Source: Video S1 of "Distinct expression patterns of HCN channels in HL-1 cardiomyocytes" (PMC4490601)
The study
The authors use HL-1 cells, a cell line derived from mouse atrial muscle cells, to examine the expression of HCN (pacemaker) channel isoforms by quantitative PCR and antibody staining, and to ask how it relates to the state of the culture.

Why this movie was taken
Live cultures on coverslips with an integrated grid were filmed to check for spontaneous contraction and map its position, so that the same places could be found again after fixing and staining. The culture is confluent; at high density these cells tend to grow in overlapping layers. This is a single panel of unstained, living cells, taken with an inverted microscope and a digital SLR camera; there is no fluorescent marker and colours do not report a protein. The bright lines, numbers (16 to 20) and letters (R to U) belong to the grid. There are 15 sequential pictures at 3 frames per second, about 5 s in all. No scale bar or clock is given.

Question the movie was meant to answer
Is there any spontaneous movement of the cells in this culture, and if so, where in the grid and with what timing?

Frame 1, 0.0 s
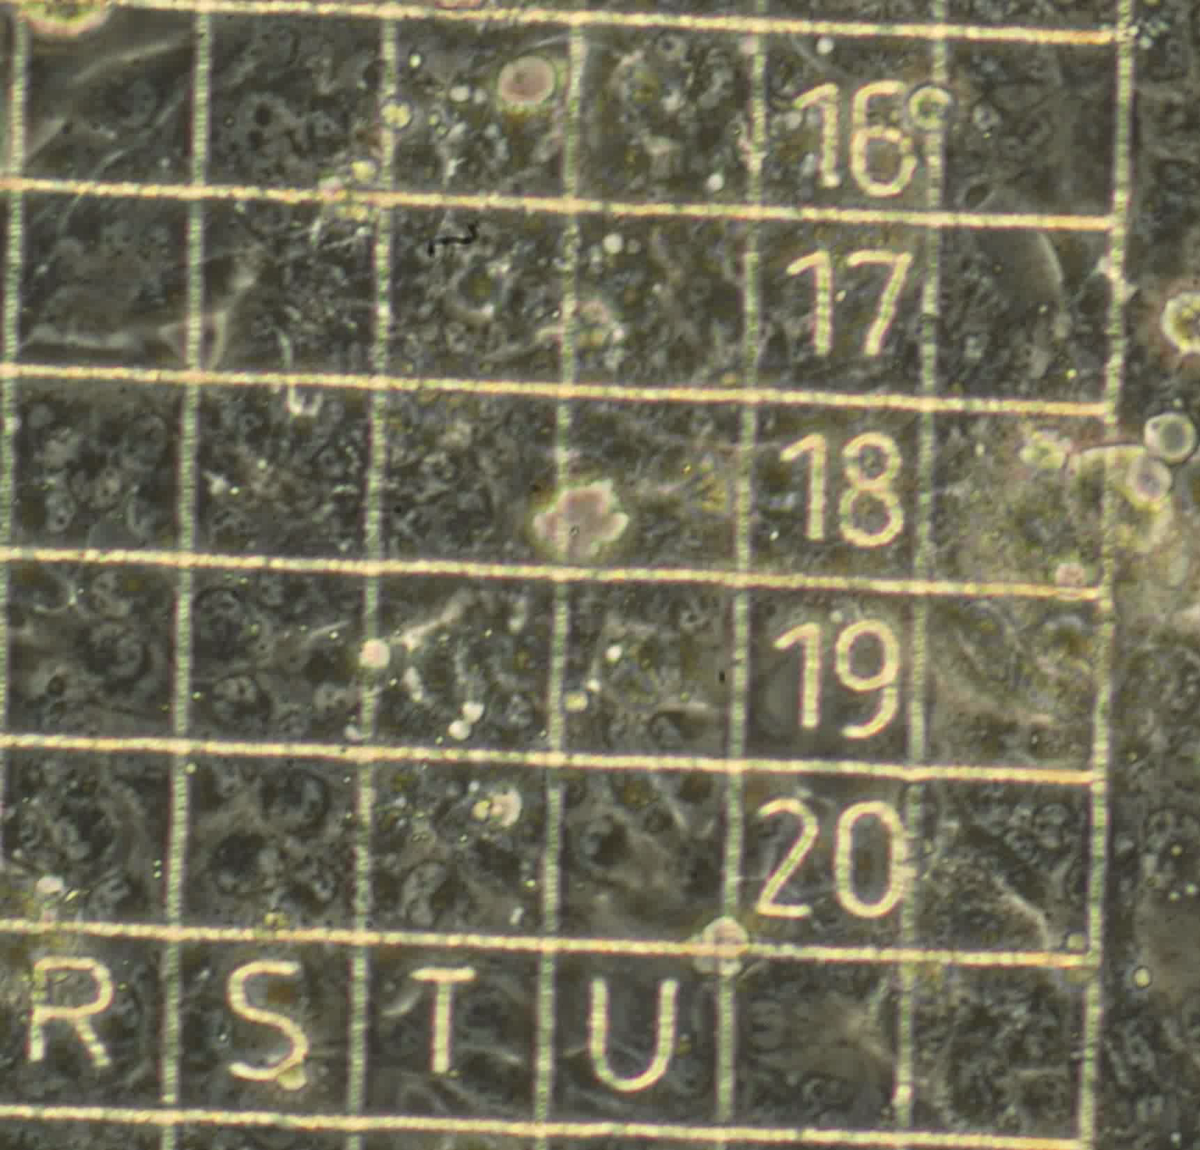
HL-1 cells form a confluent sheet of mouse atrial-derived muscle cells here, packed without obvious gaps across the grid, with outlines hard to separate, as expected where cells overlap in layers. Rounded, refractile cells and clumps, probably dying or loosely attached, sit on the sheet, the largest on the T/U border in row 18; a thicker mass, possibly piled-up cells, lies beyond the numbers at row 18.

In such cells, a beat starts when the membrane drifts to threshold. HCN channels, opened by hyperpolarisation, can contribute inward current to that drift, alongside calcium cycling and other currents. The action potential admits calcium through L-type channels, ryanodine receptors release more from the sarcoplasmic reticulum, and myofilaments shorten until calcium is pumped away. Gap junctions can pass the excitation on, so one pacemaking group may drive its neighbours.

The movie asks whether any patch does this spontaneously. A beat should appear as a brief, reversible tug on cells and attached debris while the etched grid stays still; at three frames per second, its fast upstroke would be poorly resolved. One still cannot distinguish a quiescent sheet from one between beats, and this unstained view says nothing about which HCN isoforms are present.

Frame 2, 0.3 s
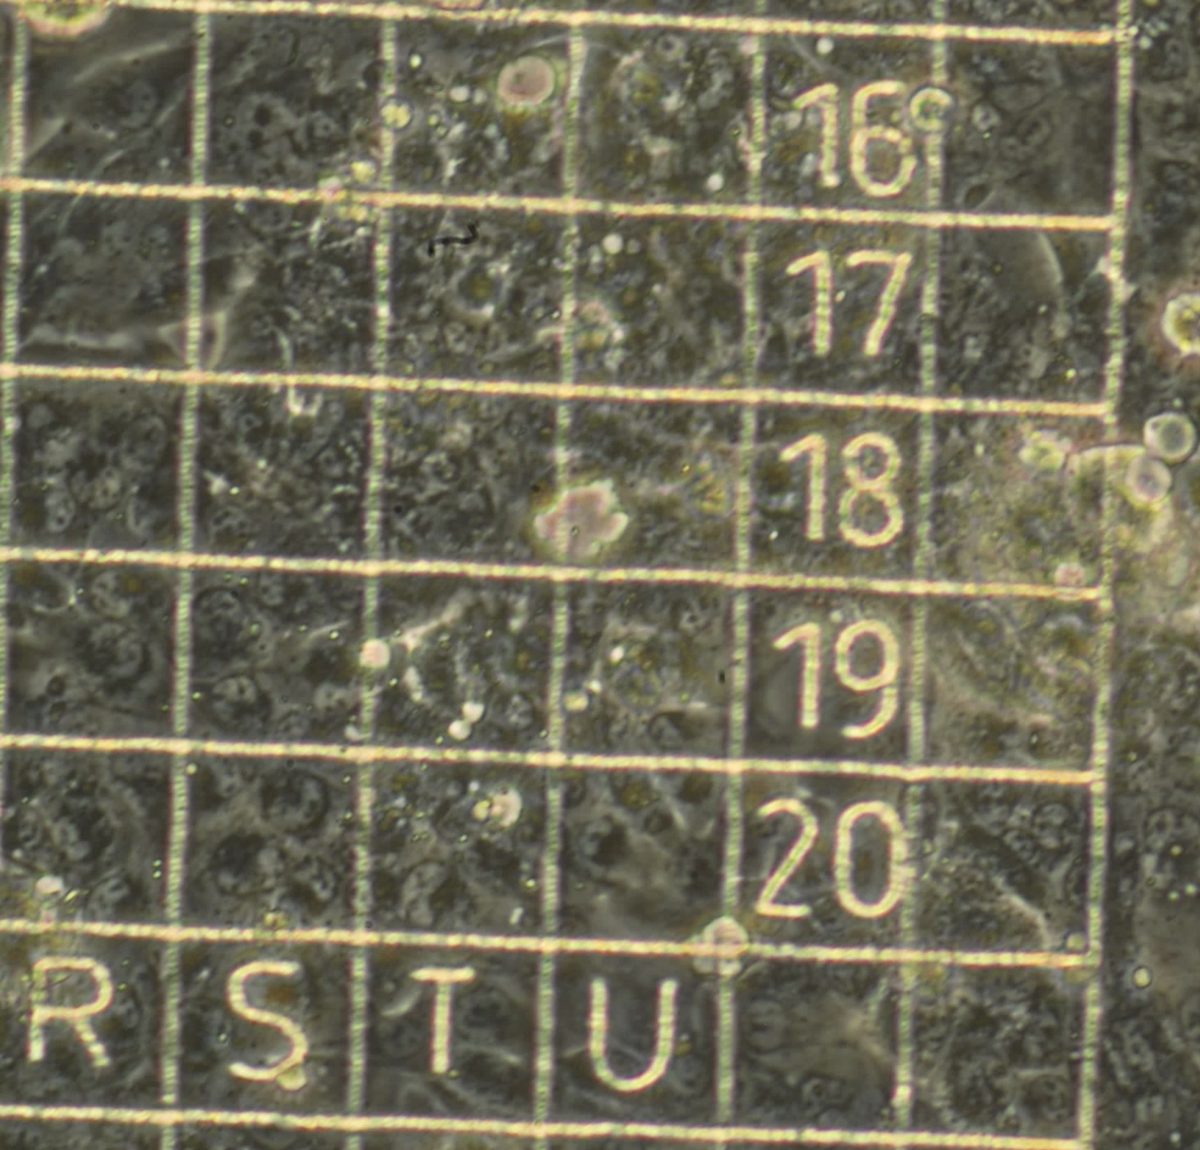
Muscle cells in square U19 may be starting to shorten, or may have been caught partway through a beat. A small refractile body on the sheet there has shifted toward the row numbers by nearly 2% of a square's width, and a neighbouring one about half as far. Cells in nearby squares shifted in the same frame, by much less: those in T19 and T18 toward column U, those on the row-number side of U18 back toward the T/U line, and those in U17 toward row 18. The etched lines and the "19" kept their places, so stage drift does not explain it.

A pull of this kind would fit calcium-activated myofilaments dragging attached material and softer neighbours. T19 could simply be towed toward U19, but the two sides of U18 moved toward each other, which suggests a second shortening site there. A loosely held particle could rock in the medium, but it would not shift surrounding cells as well. The return stroke is needed to decide: relaxation, as calcium is pumped back into the sarcoplasmic reticulum, should bring everything back. One displacement gives neither a rhythm nor the origin of any excitation.

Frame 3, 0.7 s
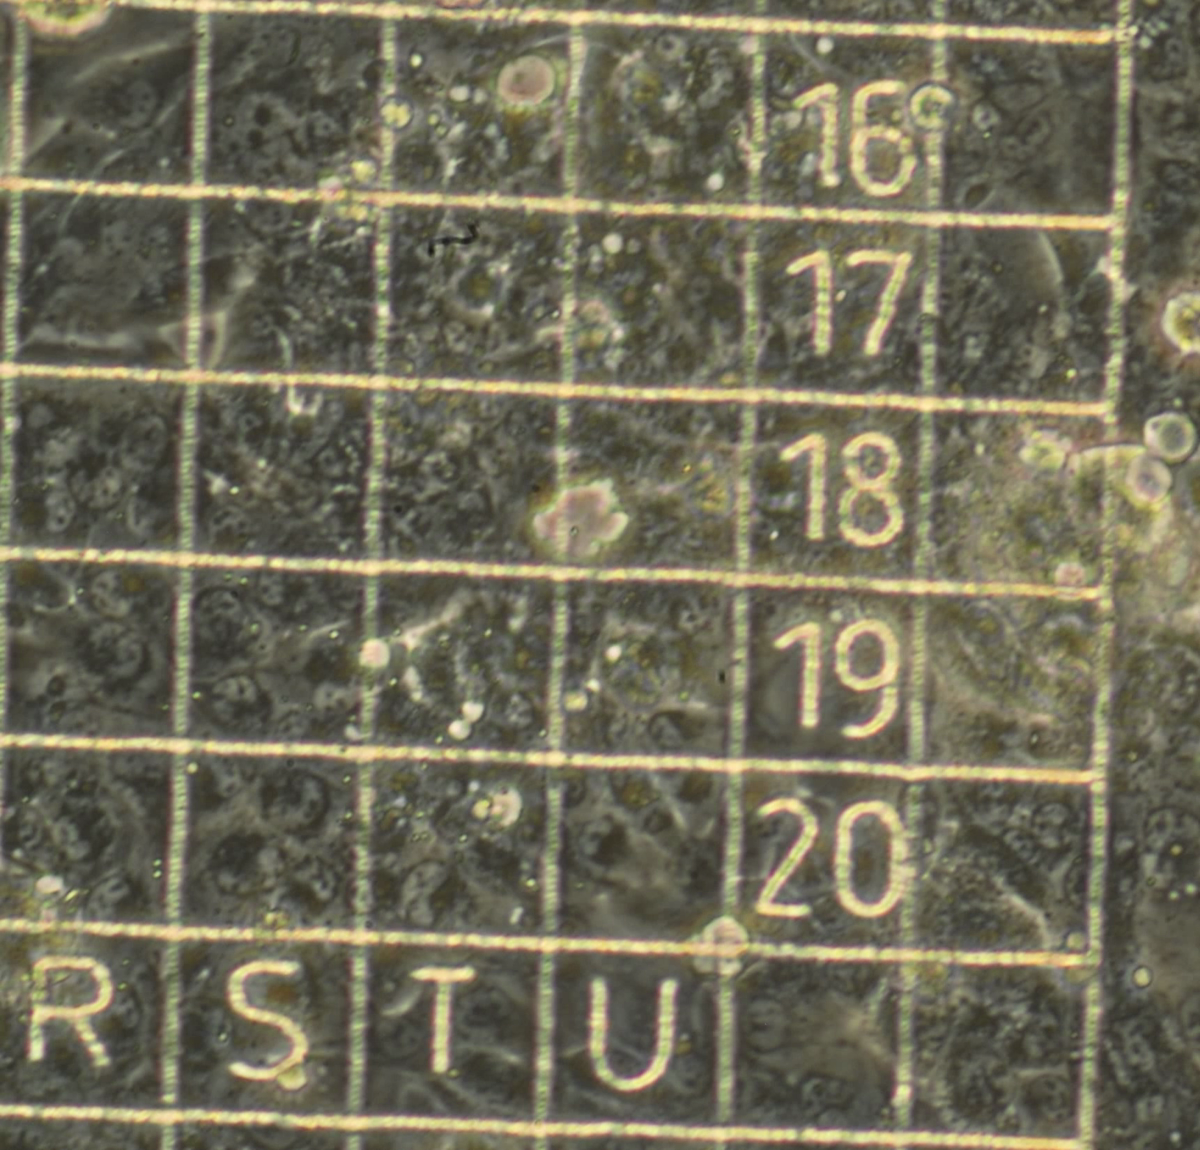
The muscle cells in U19 now appear to be relaxing: the small refractile body that had been pulled toward the row numbers has moved back toward the T/U line, and its nearest neighbour has come back over about half that distance. The cells of U18, T18, T19 and U17 returned in the same frame, while the grid held still. The cell texture beside the body, near the pale streak, changed too, so cells are moving underneath and a loose particle rocking alone is unlikely.

This is the return stroke that a beat requires. Probably the sarcoplasmic reticulum pump and sodium–calcium exchange are clearing calcium, cross-bridges are letting go, and stretched neighbours and adhesions are recoiling. The excursion out and back fits within about 0.7 s, but three frames cannot give its true duration. Repetition would show whether these cells have a rhythm. No shortening passes visibly from square to square; the squares that moved did so together, within the time of one frame.

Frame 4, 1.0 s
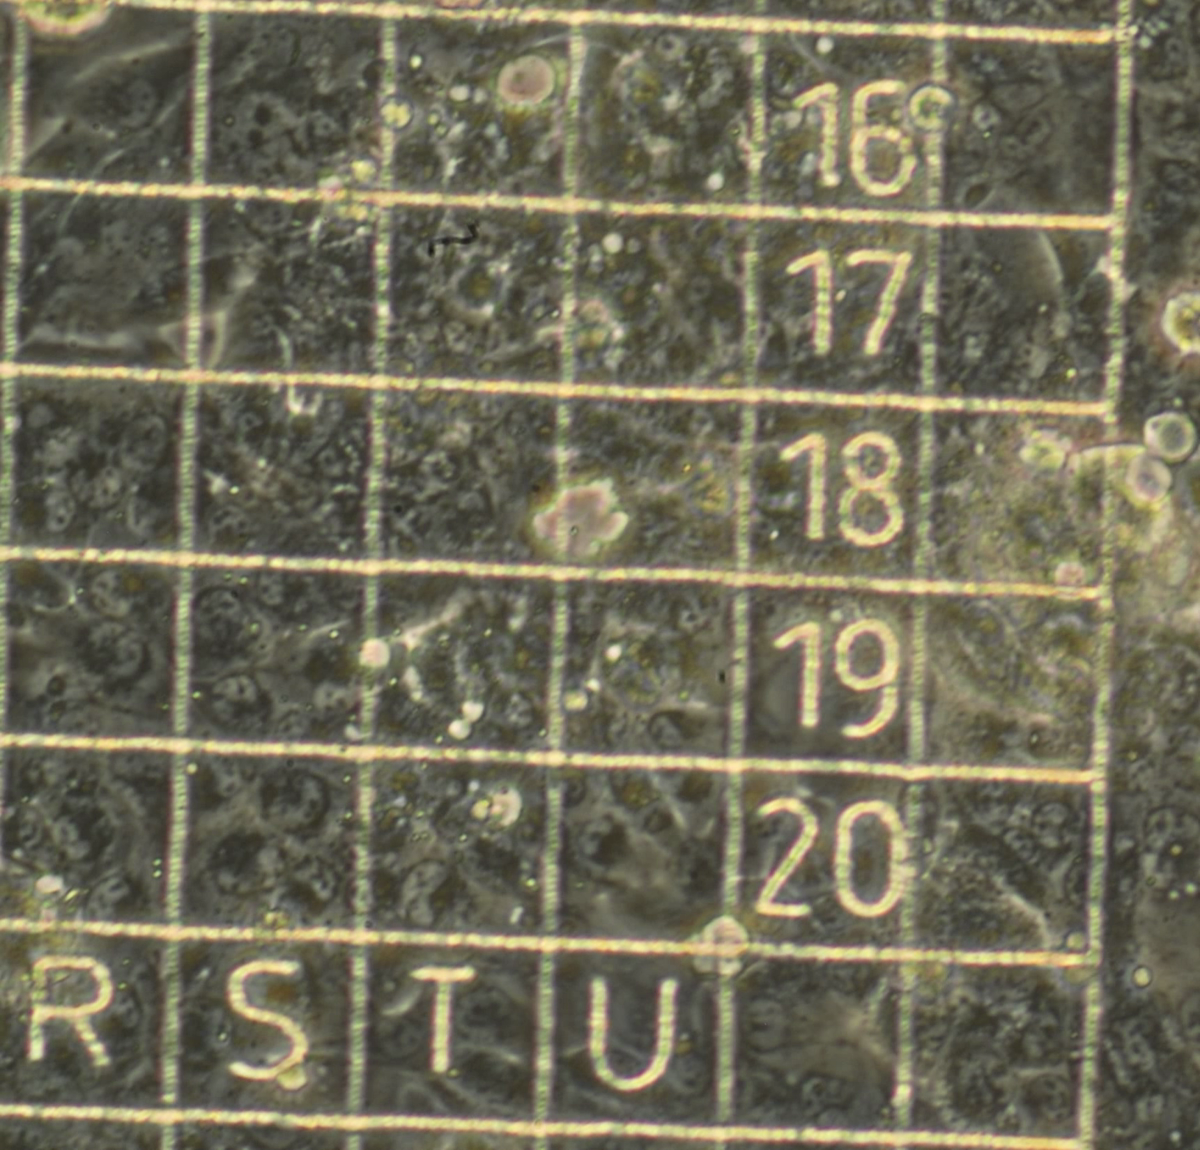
The muscle cells in U19 look at rest: the small refractile body sits where it had returned to at 0.7 s, its neighbour has not moved, and the adjoining squares that had moved with it are also still. The body neither overshoots nor drifts on. That fits cells that have finished relaxing and weakly disfavours a particle rocking freely in the medium, though one still interval cannot exclude it.

If the earlier excursion was a beat, this is probably the pause after it. Cytosolic calcium would be low and the myofilaments slack, while the membrane may be drifting back toward threshold on HCN and other inward currents, none of which can be seen here. No neighbouring cells have followed with a late contraction, so whatever moved the adjoining squares acted within the same frame as U19. A second tug in U19 would be needed to call this a rhythm.

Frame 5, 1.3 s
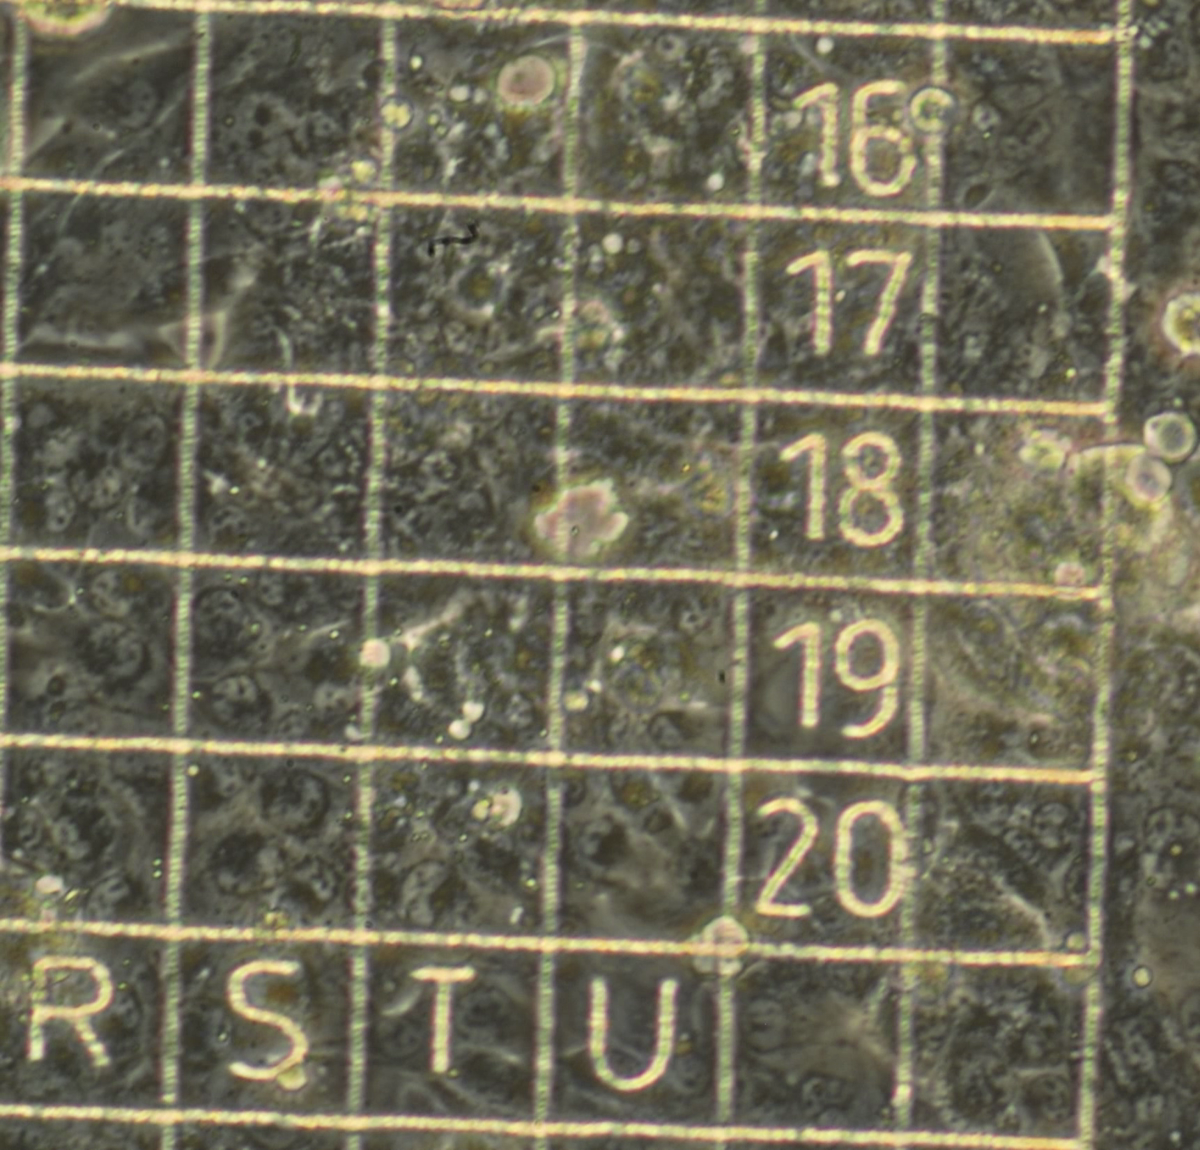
The muscle cells in U19 are probably shortening again. The small refractile body has moved toward the row numbers for a second time, in the same direction as at 0.3 s, and looks slightly drawn out, so it may have tilted or been caught mid-stroke. Its neighbour moved about half as far, the cell texture between the body and the pale streak changed with it, and the grid stayed put. A repeated tug along one axis, after a still interval, favours contraction over a particle rocking at random.

The two tugs lie about 1 s apart, give or take a frame, so membrane drift, calcium release and recovery would have to fit within that time. One interval only hints at a rhythm. The surrounding cells repeated their smaller movements too: T19 and T18 toward column U, the two sides of U18 toward each other, U17 toward row 18. Even the clump on the T/U border in row 18 is nudged slightly, as expected if it rides on moving cells. Movement in opposite directions within U18 is hard to explain as drag from U19 alone, so a second group is probably contracting with it, perhaps excited through gap junctions.

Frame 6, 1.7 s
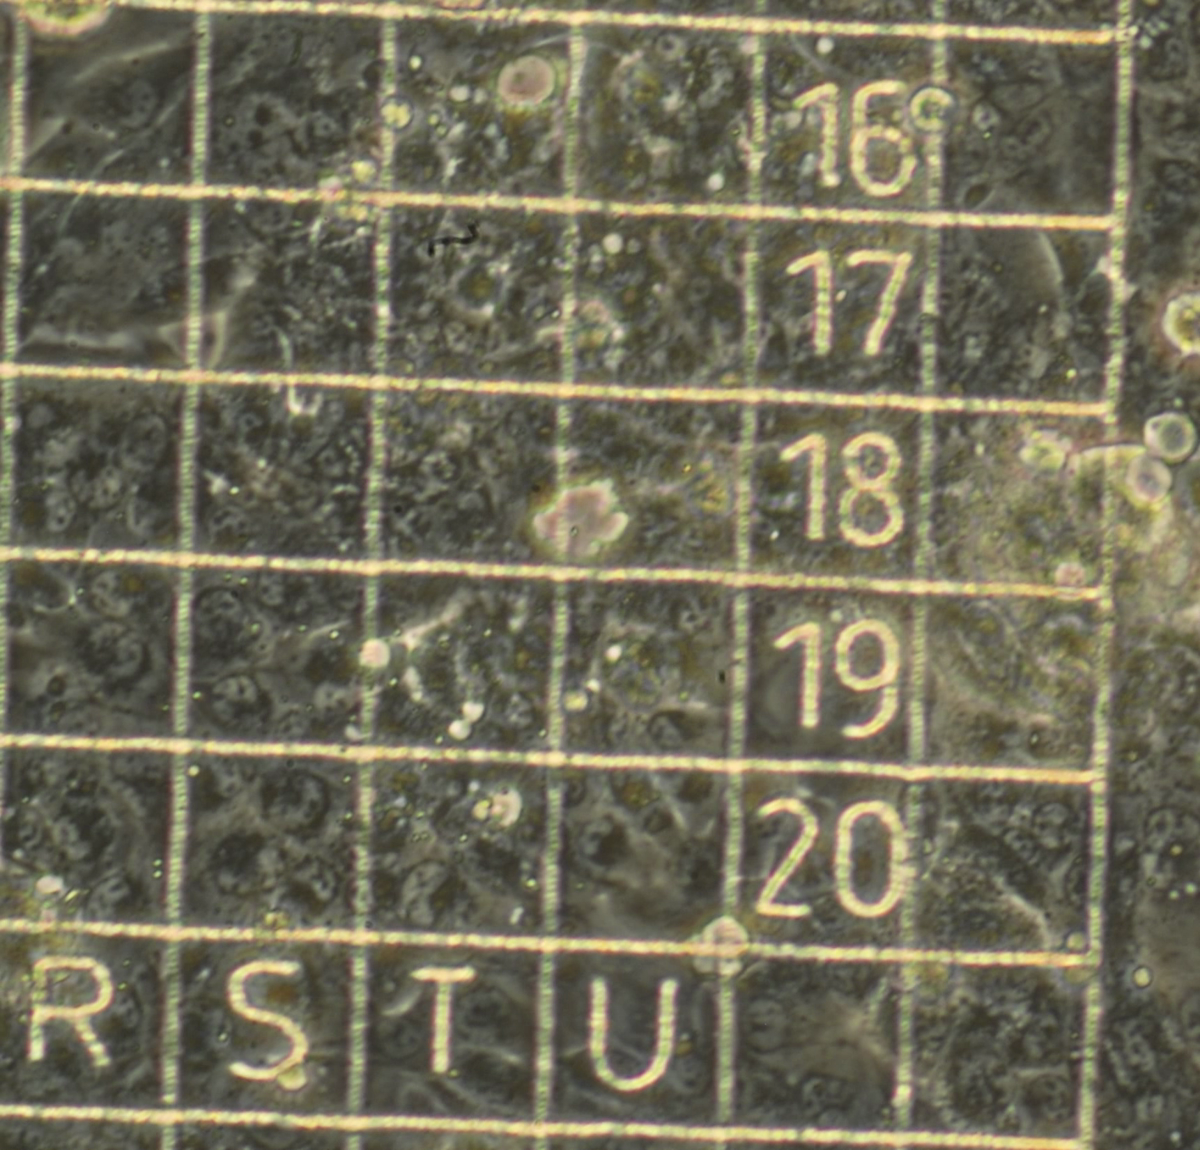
The muscle cells in U19 have relaxed again, completing a second out-and-back cycle. The small refractile body has returned toward the T/U line and is compact again, and its nearest neighbour has come back about half as far. The pale streak on the far side of the patch now extends slightly further toward the T/U line, as if a cell margin shortened at 1.3 s has lengthened. Cell structure changing along with the body makes a loose particle rocking alone less likely, and the grid held still. The cells of U18, T18, T19 and U17 recoiled in the same frame.

As before, most of the return fits within one frame interval, so calcium removal and elastic recoil are probably quick in both cycles. The sequence of tug, return and pause, then tug and return, fits a spontaneous beat about once per second. At three frames per second, however, a faster rhythm, such as two beats per second, could look the same. Both the U19 patch and the cells around it follow the same timing.

